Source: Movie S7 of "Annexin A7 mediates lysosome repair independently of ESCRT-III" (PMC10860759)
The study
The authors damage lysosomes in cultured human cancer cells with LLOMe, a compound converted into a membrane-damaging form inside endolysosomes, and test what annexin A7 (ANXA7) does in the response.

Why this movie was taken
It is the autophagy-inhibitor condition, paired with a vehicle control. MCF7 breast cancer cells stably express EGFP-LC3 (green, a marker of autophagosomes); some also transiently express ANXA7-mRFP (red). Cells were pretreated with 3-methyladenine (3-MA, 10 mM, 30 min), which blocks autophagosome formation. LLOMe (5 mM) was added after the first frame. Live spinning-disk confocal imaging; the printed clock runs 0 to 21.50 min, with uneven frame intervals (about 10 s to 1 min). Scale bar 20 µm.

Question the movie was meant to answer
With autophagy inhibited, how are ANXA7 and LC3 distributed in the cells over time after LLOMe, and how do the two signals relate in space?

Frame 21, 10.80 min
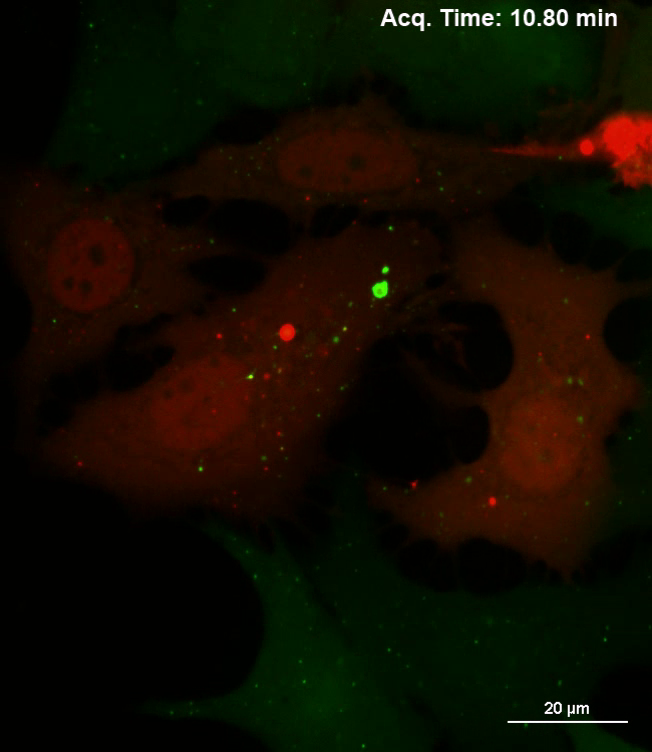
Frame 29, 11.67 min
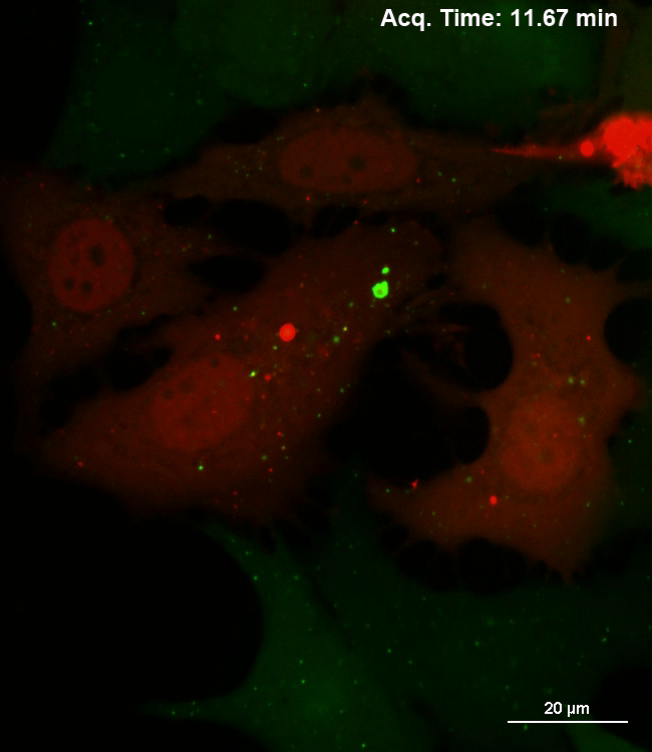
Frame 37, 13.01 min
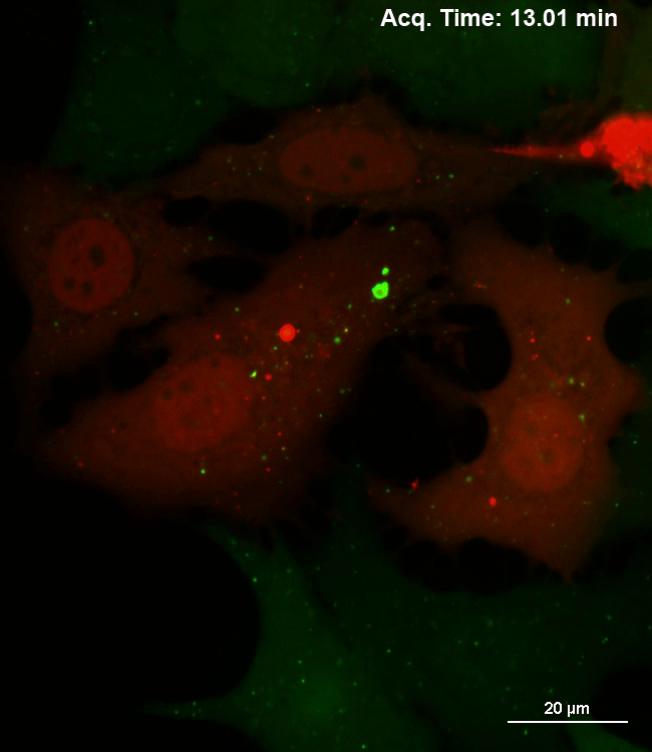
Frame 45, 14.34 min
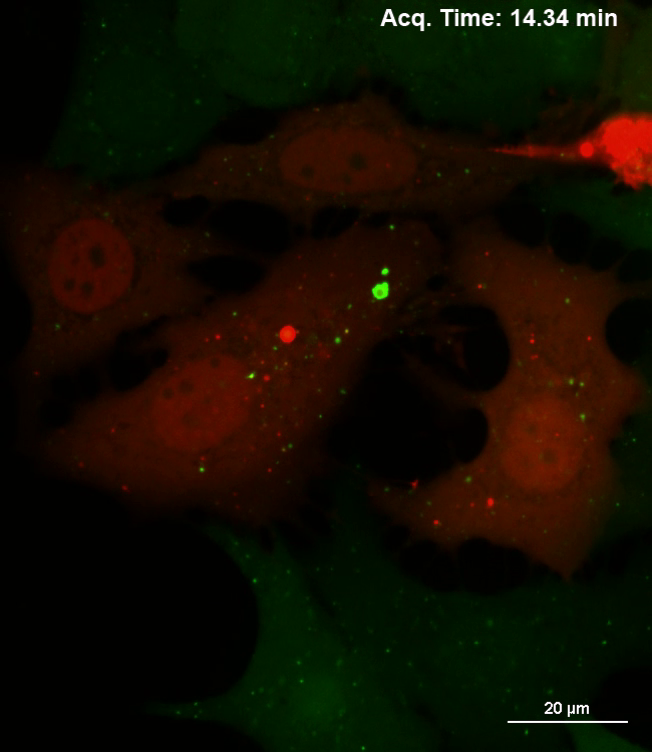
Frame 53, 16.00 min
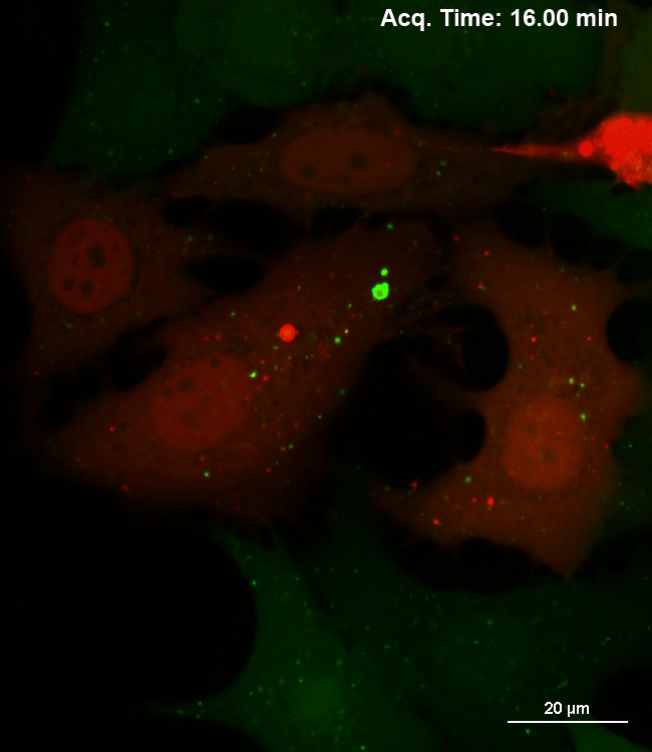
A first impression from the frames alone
LC3 dots multiply despite the stated 3-MA pretreatment. Seen: LC3 dots around this nucleus rise from about 9 at 10.8 min to about 24 at 21.5 min (counts from the notes), gradually and beyond the 9-10 min refocusing. Known: 3-MA suppresses VPS34-dependent autophagosome formation, whereas direct LC3 conjugation to damaged endolysosomes can be largely insensitive to VPS34 inhibition. Inference: part of the LC3 response may be direct conjugation to damaged lysosomes. Incomplete 3-MA block, stalled clearance of older autophagosomes, or a swap with the vehicle movie are alternatives.

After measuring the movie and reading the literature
Late LC3 dots appear despite an autophagy blocker
In one of five cell regions given an autophagy blocker before lysosome damage, dots of the autophagy-linked protein LC3 rose slowly around the nucleus beyond what refocusing clearly explains, but focus drift could account for much of it and the movie cannot say what the dots are.

The test that would settle this, a z-stack, cannot be run, and the nearest substitute came out inconclusive. When the rise in LC3 dots is adjusted for reference-dot blur and nuclear contrast, the slope in the lower untransfected cell stays positive (1.35 dots/min) but its interval includes zero (-0.24 to 1.69), and none of the other four regions keeps a clear rise.

What is seen is a gradual build-up of dots around one nucleus. Fitted spots go from 19 at 10.8 min to 39 at 21.5 min; strong spots from 19 to 36 in block means. The last step, from 26.5 to 36.3, coincides with the worst blur, and the count was flat between frames 45 and 60. In favour of a real part, frames 16-20 and 53-60 are equally blurred, yet the strong count is 17.6 against 26.5; nuclear contrast is not matched between them, so this is supportive only. I therefore claim a probable modest rise in 1 of 5 regions, and no more.

The condition is as published: Figure 5E shows this field and Figure 5D matches the vehicle movie. In the vehicle movie strong dots rise three to four fold in 3 of 3 regions. The authors report that 3-MA markedly reduces LC3 dots and lipidation, and their blots at 15 min agree, with a weak band left. Their image panel stops at 9 min, before this rise. Cell death in this line under LLOMe is only a few per cent.

The cause is untested. Direct conjugation of LC3 to damaged lysosomes is documented: it ignores VPS34 inhibition in MCF10A cells and persists without FIP200 in HeLa cells. But that route alone would leave 3-MA with little effect, and the blots show a large effect. A partial block with a slow residual response is my preferred reading at about 45%, focus alone about 30%, direct conjugation about 20%.

There is no lysosome marker in this cell, no replicate 3-MA movie, and the counts come from compressed, display-scaled frames. The useful point is a caution: a blocker judged at 9 to 15 min says little about LC3 later, and LC3 dots under 3-MA are not by themselves autophagosomes. The second point is already established by the opened papers, so the finding scores low.

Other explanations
1) Focus drift and image processing alone, about 30% (raised from 15%). For: adjusted slope interval includes zero, nuclear contrast rises throughout, final jump coincides with blur; lower-right reaches 22-29 strong spots at the refocus against 34 at the end. Against: frames 16-20 against 45-60 at matched or lower blur; the lower cell's strong count barely moves at the refocus step.

2) The residual is mainly direct LC3 conjugation to damaged lysosomes (CASM), about 20%. For: in MCF10A cells LLOMe relocalises GFP-LC3A despite VPS34 inhibition or ATG13 loss; in FIP200-knockout HeLa cells LC3B is still lipidated. Against: this predicts little 3-MA effect, yet most LC3-II is lost at 15 min. No lysosome marker; rings not resolved.

3) Stalled clearance of older autophagosomes, about 4%. LLOMe may stop degradation (established knowledge), but with formation blocked the number should not climb much. Not directly tested.

4) Swap with the vehicle movie, about 1%. Figure 5E, labelled 3-MA, is this field; Figure 5D, vehicle, matches Video6. A mislabel by the authors upstream of both cannot be tested.

Cell death is unlikely to be the cause: the authors report only a few per cent death in MCF7 EGFP-LC3 cells with 5 mM LLOMe up to 120 min, without 3-MA.

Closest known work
Nearest: PMC10561555 (opened): LLOMe relocalises GFP-LC3A in under 12 min in MCF10A, insensitive to VPS34-IN1 and ATG13 loss. Same: LC3 dots after LLOMe despite an autophagy block. Differs: selective inhibitor, 250 uM LLOMe, no loss of response; here most LC3-II is lost and the remainder is late. Left as new: only the possible late timing under 3-MA, in one region.
PMC10481663 (opened): LLOMe lipidates LC3B in FIP200-KO HeLa cells; TECPR1 route. Differs: genetics, no 3-MA in the passages read.
PMC10476172 (opened): TECPR1 conjugates LC3; wortmannin halves LC3 on Salmonella vacuoles only without TECPR1. Differs: bacteria.
PMC9082624 (opened): V-ATPase in CASM; other stimuli.
PMC8523161 (opened): VPS34 inhibition blocks clearance of galectin-3 puncta in neurons; not LC3 dots.
PMC12128658, PMC11983544, PMC12865045: abstract only.

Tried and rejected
Focus-adjusted regression: did not establish the rise (interval includes zero in the lower cell). Large dot size as a sign of swollen lysosomes: rejected, reference dots blur as much. A field-wide rise: not supported once focus is included, though raw slopes over frames 21-51 are positive in 5 of 5 regions. My earlier statement that focus was fixed in frames 21-50 is withdrawn: reference dots were sharp but nuclear contrast rose. File swap: rejected from Figure 5D/E. Integrated intensity: dropped, dominated by aggregates and edges. A check gave no output and was redone as a check. Searches for a 3-MA plus LLOMe LC3 time course found none in titles or abstracts.

